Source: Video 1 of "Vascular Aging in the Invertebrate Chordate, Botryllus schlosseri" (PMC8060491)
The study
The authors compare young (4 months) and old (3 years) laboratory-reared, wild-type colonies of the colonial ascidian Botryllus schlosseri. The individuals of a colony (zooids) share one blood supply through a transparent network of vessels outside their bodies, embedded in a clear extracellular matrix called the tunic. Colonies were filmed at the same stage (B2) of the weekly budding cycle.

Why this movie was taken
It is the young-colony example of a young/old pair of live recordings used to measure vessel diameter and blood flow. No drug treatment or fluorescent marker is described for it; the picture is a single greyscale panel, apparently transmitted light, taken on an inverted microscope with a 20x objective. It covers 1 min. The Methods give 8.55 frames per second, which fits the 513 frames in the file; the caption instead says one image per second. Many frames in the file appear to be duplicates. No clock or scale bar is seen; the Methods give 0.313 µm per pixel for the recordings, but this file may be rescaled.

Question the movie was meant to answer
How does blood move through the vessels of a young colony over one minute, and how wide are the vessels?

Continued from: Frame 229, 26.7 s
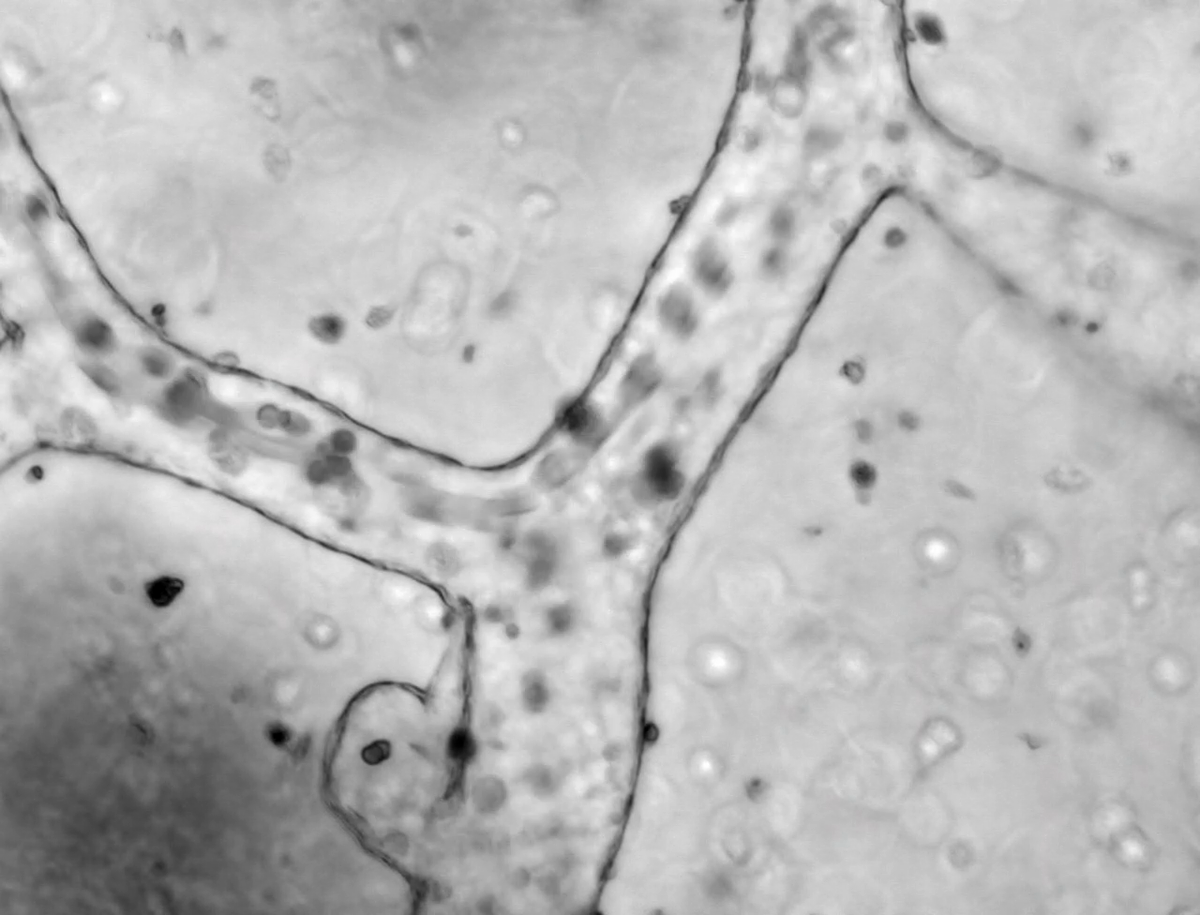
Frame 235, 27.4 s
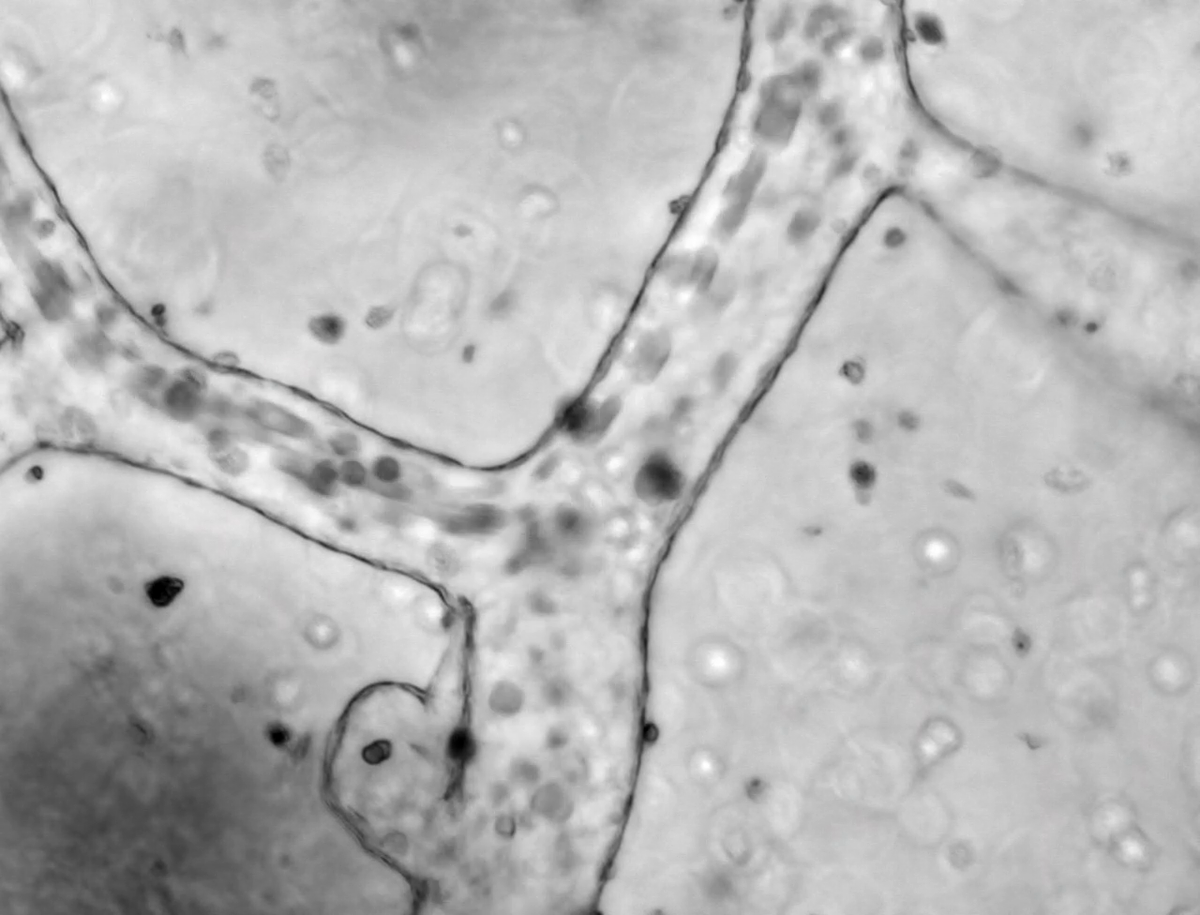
The upper limb carries a brief surge of blood, which rises and eases within about 0.7 s. One hemocyte on the side away from the bend can be followed from the junction toward the fork: it speeds up from roughly 70 µm/s near 26.8 s to about 140 µm/s around 27.2 s, then eases to about 90 µm/s by 27.4 s, if the published scale and frame rate hold. Neighbours along the inner bend streak at the same peak. With vessel widths steady, this fits one pressure pulse, probably a heartbeat.

The lower limb supplies the surge: its mid-lumen hemocytes climb at about 60–85 µm/s from 27.0 to 27.2 s, then slow sharply. The side branch again answers out of step, its cells compact near 27.0–27.1 s and streaking by 27.3–27.4 s. A pale lower-limb cell beside the spur climbs at only about 35 µm/s, as expected in the slower layer near the wall.

The dark side-branch cluster still creeps, but its leading cell now appears to pull ahead, suggesting loose contact rather than firm adhesion. The junction and pouch cells hold.

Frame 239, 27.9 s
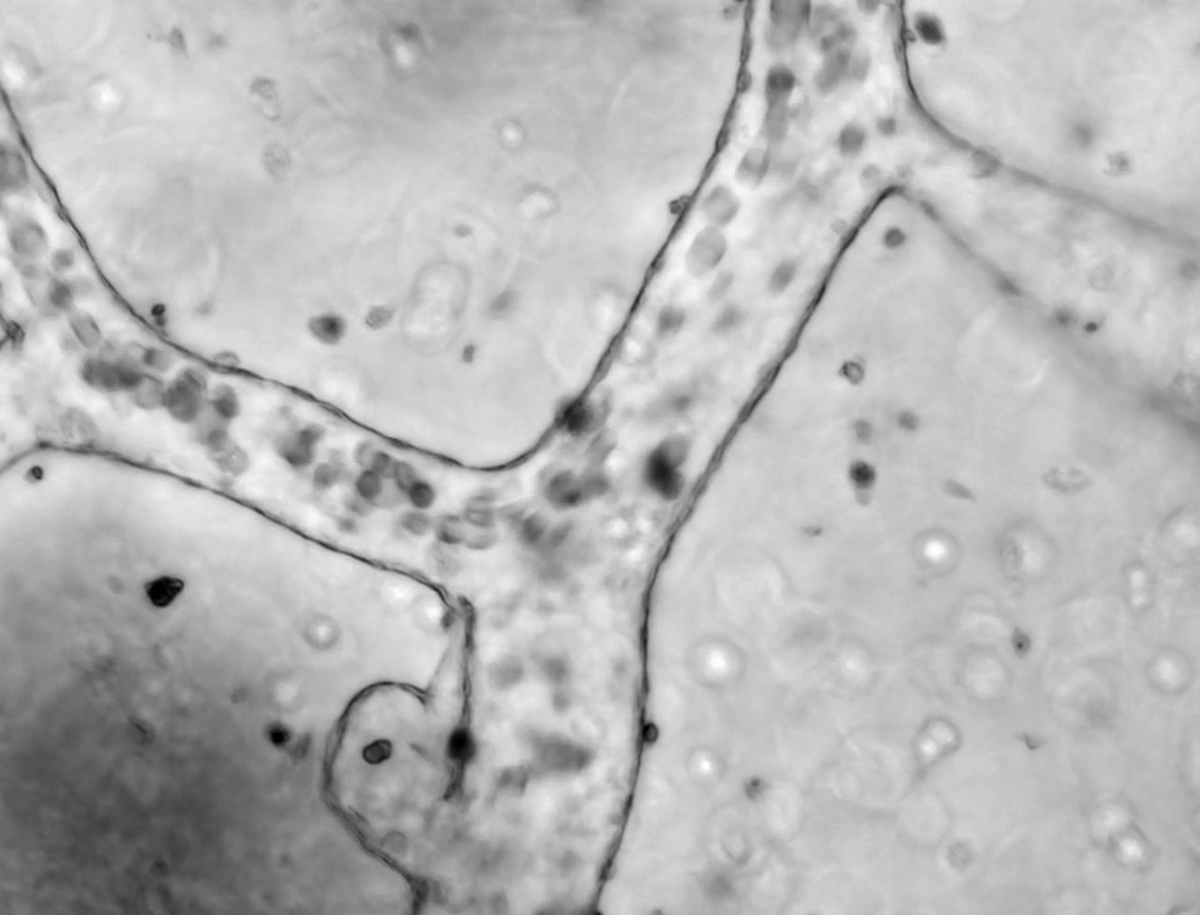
The two inputs to the junction now seem to take turns, which strengthens the suggestion that they peak at different times. From 27.4 to 27.7 s, side-branch hemocytes streak around the bend while pale cells in the lower limb barely move. By 27.9 s, side-branch cells are mostly compact, whereas lower-limb cells climb again at very roughly 25–40 µm/s, if the published scale and frame rate hold. Pressure waves arriving by different routes, or competition between streams sharing one outlet, could explain this.

The upper limb keeps draining both, below its recent surge. A large pale hemocyte and a smaller one below it both slow from about 75 to 50 µm/s near 27.6 s, then recover to about 70, so outflow never stops. Vessel widths stay steady.

The dark side-branch cluster still lags at about 20 µm/s. The dark junction cell near the outer wall looks narrower, with a paler lobe downstream; it may be tilting on its attachment, or a passing cell may overlap it.

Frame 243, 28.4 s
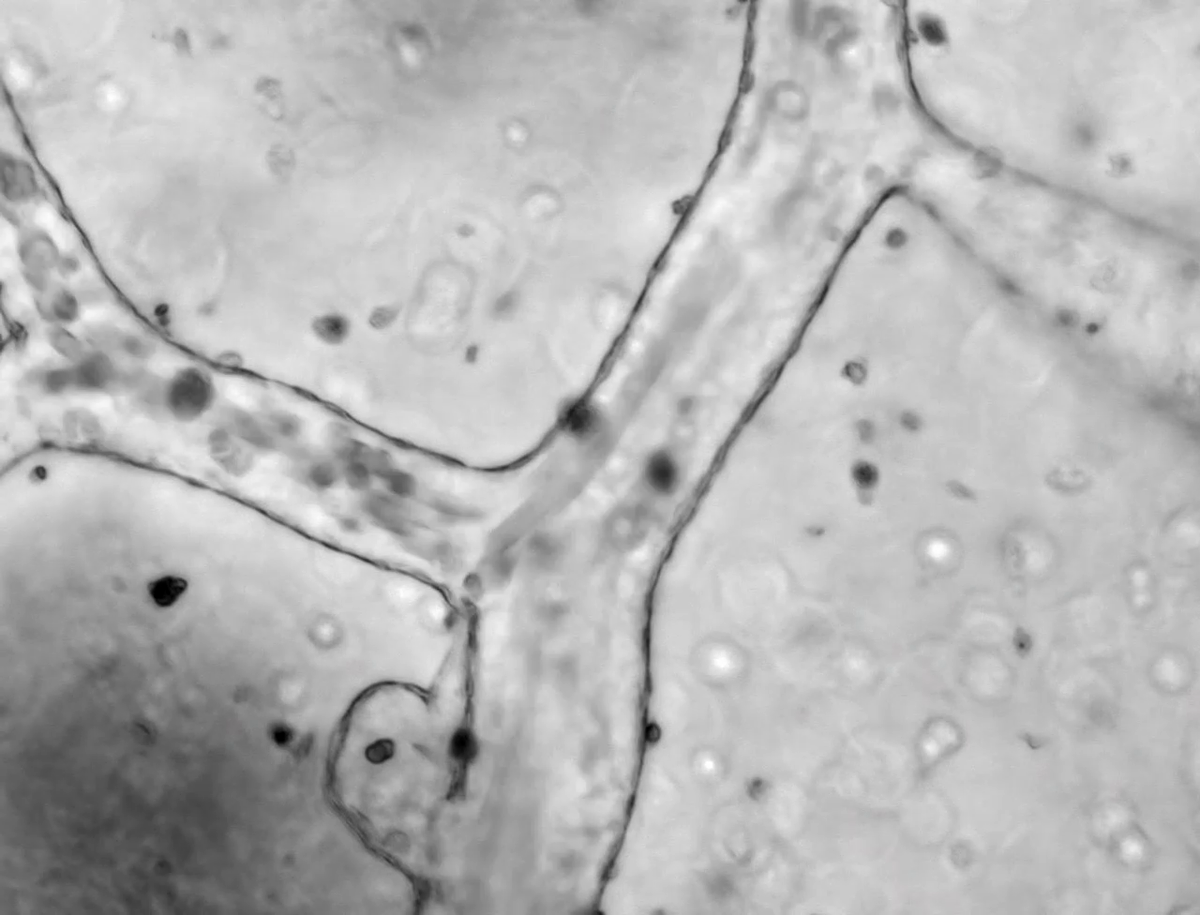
Blood reverses through the whole junction at about 28.0 s. Hemocytes in both main limbs nearly stop at 27.9 s, so outflow does halt at times. Those in the lower limb then run away from the junction at about 110–130 µm/s by 28.1 s and over 200 µm/s soon after, on the published scale, while a long streak of cells in the upper limb advances down toward the inner bend. The upper limb has therefore become the supply. In the side branch cells halt and retreat from the junction, reaching about 45 µm/s, and pale cells at the branch mouth are pushed back too.

The whole tunic jerks by about 1–2 µm as this happens, just as it did at the reversal near 8 s, and vessel widths stay steady. A contraction elsewhere in the colony would explain both the tissue movement and the sudden push better than a heart reversal alone. In other colonies zooids close their siphons spontaneously, sometimes several together [PMC9720745], but no zooid is in view here, so this is a guess.

The outer dark junction cell loses its pale lobe without moving, favouring a passing cell over tilting.

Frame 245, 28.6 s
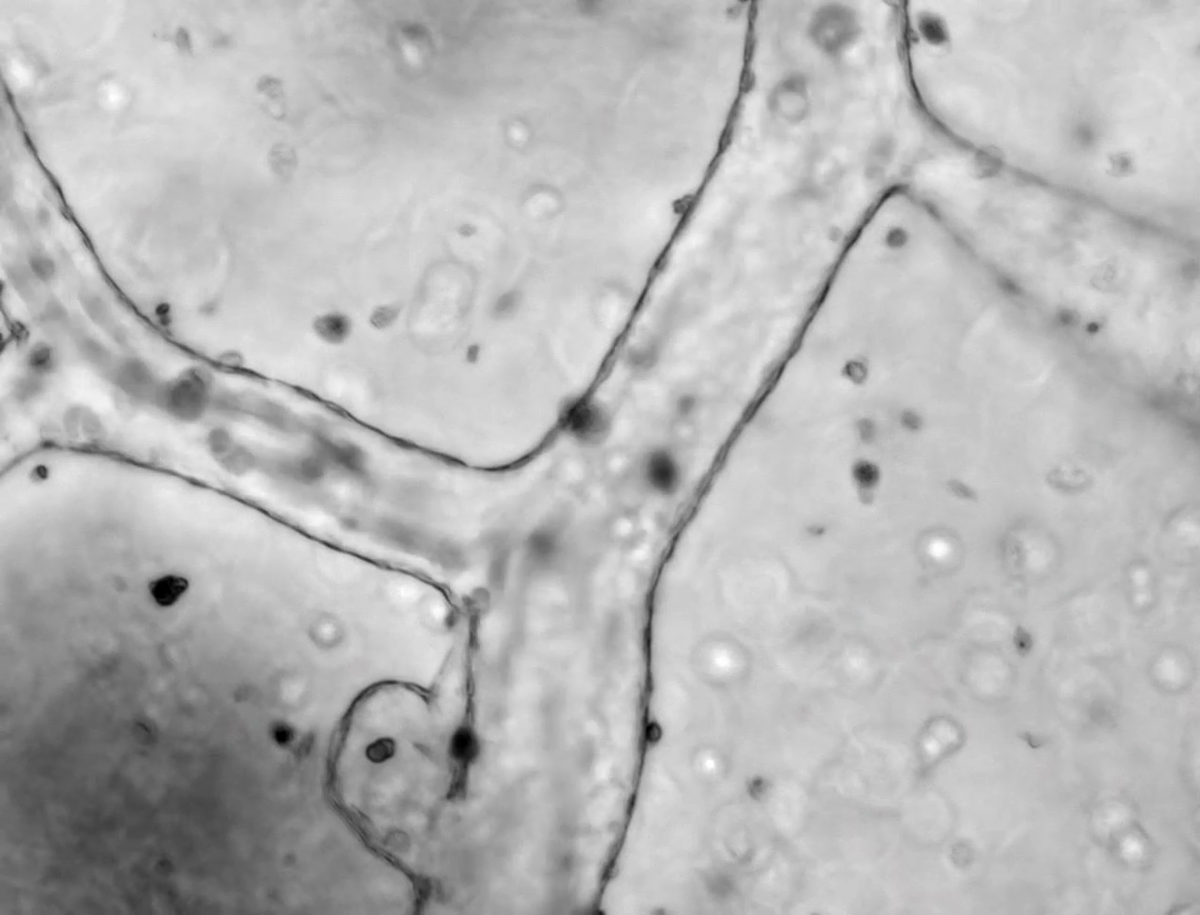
Blood now drives down from the upper limb into both the lower limb and the side branch, so the reversal is strengthening. A long streak of hemocytes at the inner bend at 28.4 s curves into the branch mouth by 28.5 s and lies farther along the branch's lower wall by 28.6 s. Within the branch, the dark leading cell retreats from the junction at roughly 60–65 µm/s on the published scale, about twice its earlier speed, and other cells there go faster still, at 80–160 µm/s. Lower-limb cells are smeared at roughly 200 µm/s or more away from the junction, while a pale cell slips only slowly past the spur tip, as expected close to a wall.

The tunic is still shifting as blood speeds up, which supports a push from contracting tissue outside this view.

A blurred dark mass at the junction stays where it is in this stream, so it is probably attached. The lagging cluster in the branch now moves readily, confirming that it was not firmly attached. The large side-branch cell changes outline but holds, perhaps tilting or overlapped by passing cells. Vessel widths stay steady.

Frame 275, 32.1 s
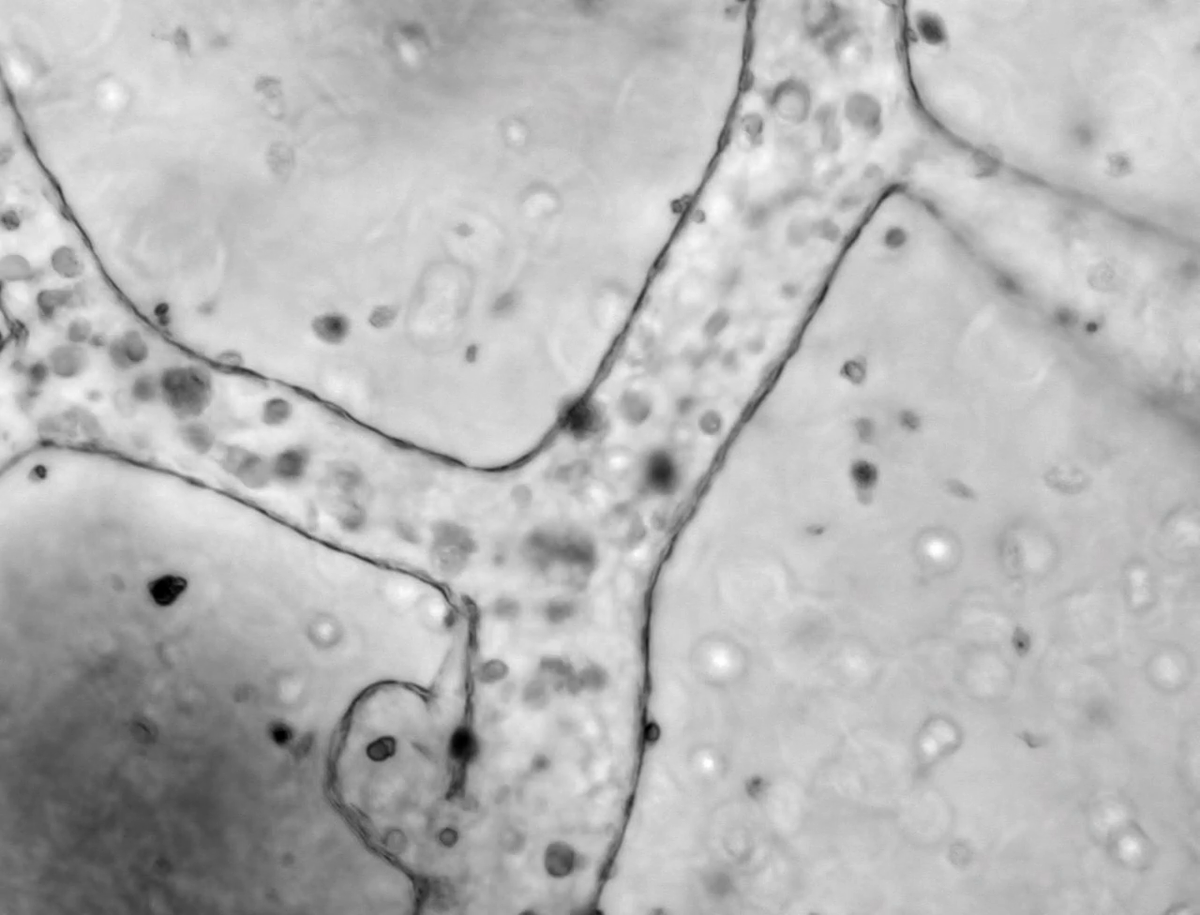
Blood keeps rushing down from the upper limb into the lower limb while the side branch stops taking it, and then the whole junction nearly stalls. Lower-limb hemocytes still run away from the junction at about 200 µm/s near 31 s on the published scale, falling to about 100 µm/s by 31.9 s and nearly zero by 32.1 s. Retreat in the side branch fades much sooner: cells there move away at about 50–70 µm/s near 29.2 s, then rock back and forth with each beat around a near-zero mean, one group drifting back toward the junction by a few µm after 31 s. Back-pressure from vessels or ampullae beyond the branch may have balanced the junction pressure.

By 32.1 s hemocytes are compact in all three vessels, with widths steady, so the push that began at 28 s has run down. Whether the flow will now turn is open.

The blurred dark mass at the junction holds its place through this fast stream, further supporting attachment. A hemocyte sits just beyond the spur tip, supporting an open pouch mouth.

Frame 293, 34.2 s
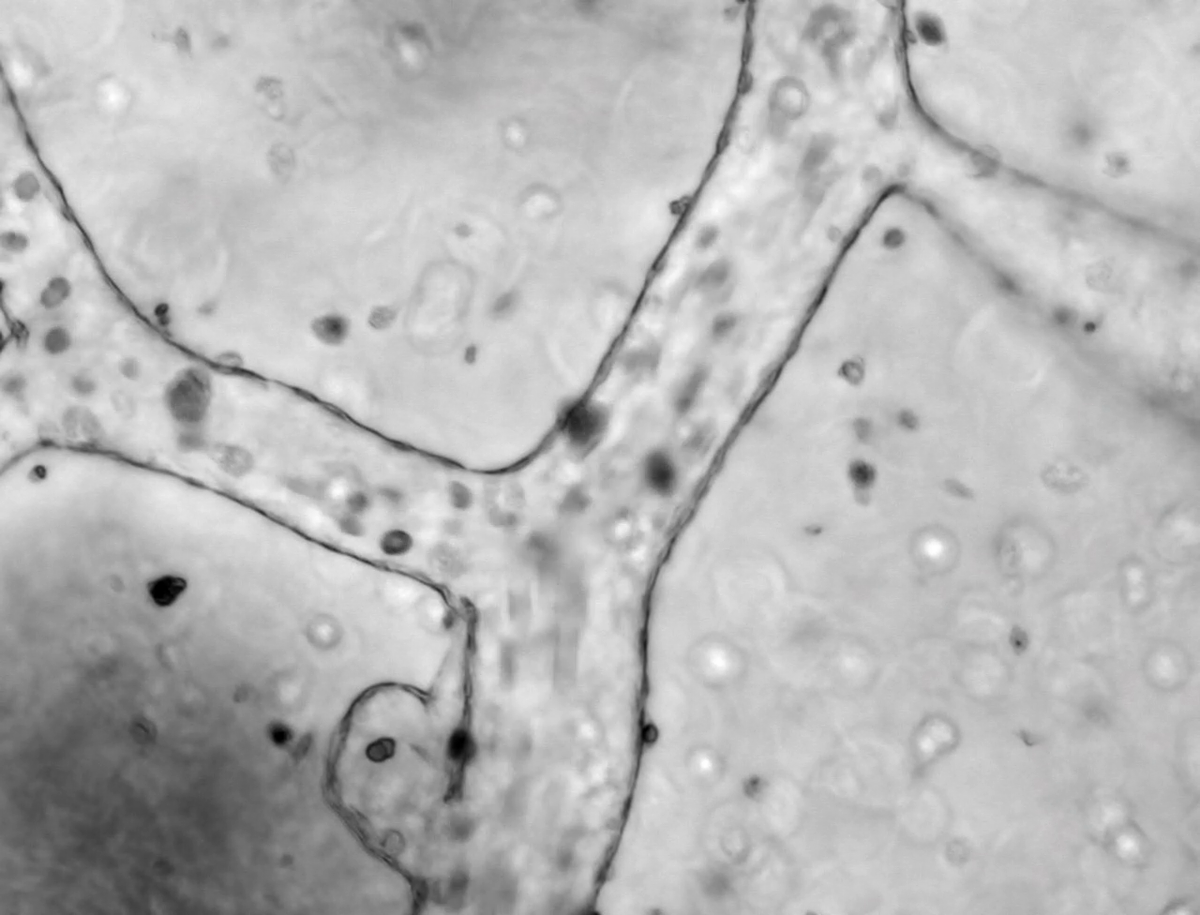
Blood turns upward again after the lull, so the reversal that began at 28 s lasted about 4.5 s. Until about 32.4 s lower-limb hemocytes still drift away from the junction at up to about 75 µm/s, on the published scale, while side-branch cells retreat slowly. Then the lower limb surges toward the junction, too blurred to follow at first and at about 150–250 µm/s near 33 s, easing to about 100 µm/s. Between 33.2 and 33.6 s a row of three hemocytes can be seen climbing it to the junction. The upper limb now carries blood away at about 80–100 µm/s.

The surge also forces blood backward into the side branch, whose cells retreat at about 110 µm/s near 32.6 s. From 33.2 s the branch idles: a sharp dark hemocyte near its mouth shifts by less than about 2 µm in a second while the main stream continues. Back-pressure beyond the branch, perhaps in ampullae, would explain this; brief adhesion would not stop so many cells together.

The tunic again shifts as the flow turns, by about 1 µm beside the lower limb, which fits contracted tissue elsewhere relaxing or another part squeezing. The blurred junction mass resists flow in this direction too. Vessel widths stay within about 0.5 µm.

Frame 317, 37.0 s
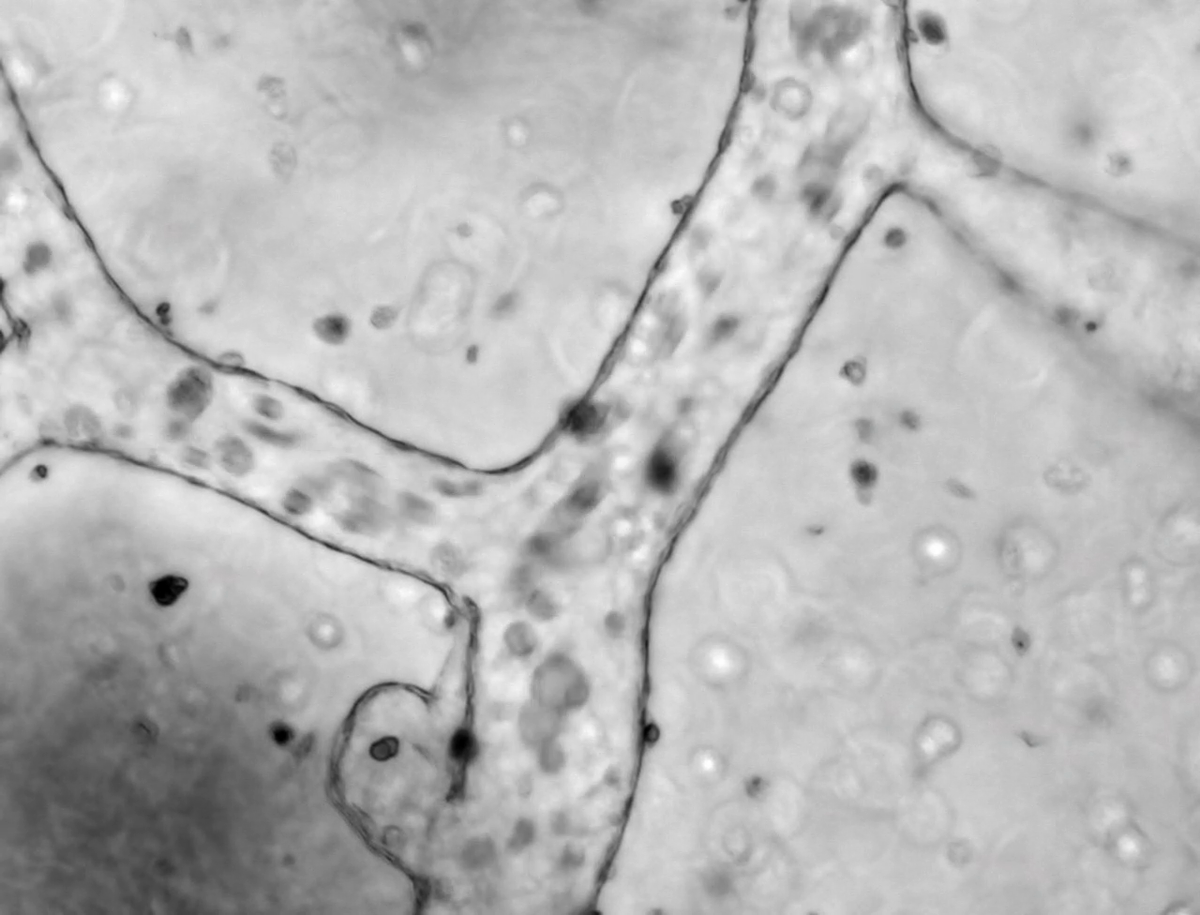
Blood from the lower limb fills both the upper limb and the side branch, and then the main stream reverses near 36.8 s. Lower-limb hemocytes climb at about 100–130 µm/s on the published scale, rising to about 200 µm/s near 36 s. In the side branch a dark hemocyte, probably the one that idled at the mouth, retreats from the junction at roughly 15–40 µm/s from 34.2 s, then faster until 35.6 s, while large pale cells move from the mouth into the branch. These cells idle near 36 s and are driven back toward the junction at about 40–80 µm/s around 36.5–36.7 s. The branch therefore takes in blood when the lower limb pushes hard and returns some of it, as if vessels or ampullae beyond it store pressure.

At 36.8 s the lower limb stops and its flow turns away from the junction, the upper limb becomes the supply, and side-branch cells retreat again at about 80 µm/s. The tunic jerks by about 0.5–1 µm at that moment, like at the earlier reversals, so contraction outside this view is again the likelier cause.

The stop reveals a mass of touching pale cells that had been climbing the lower limb, probably a loose aggregate; whether it is the earlier one is unknown. Vessel widths stay steady, and the attached junction cells and sheltered pouch cell hold.

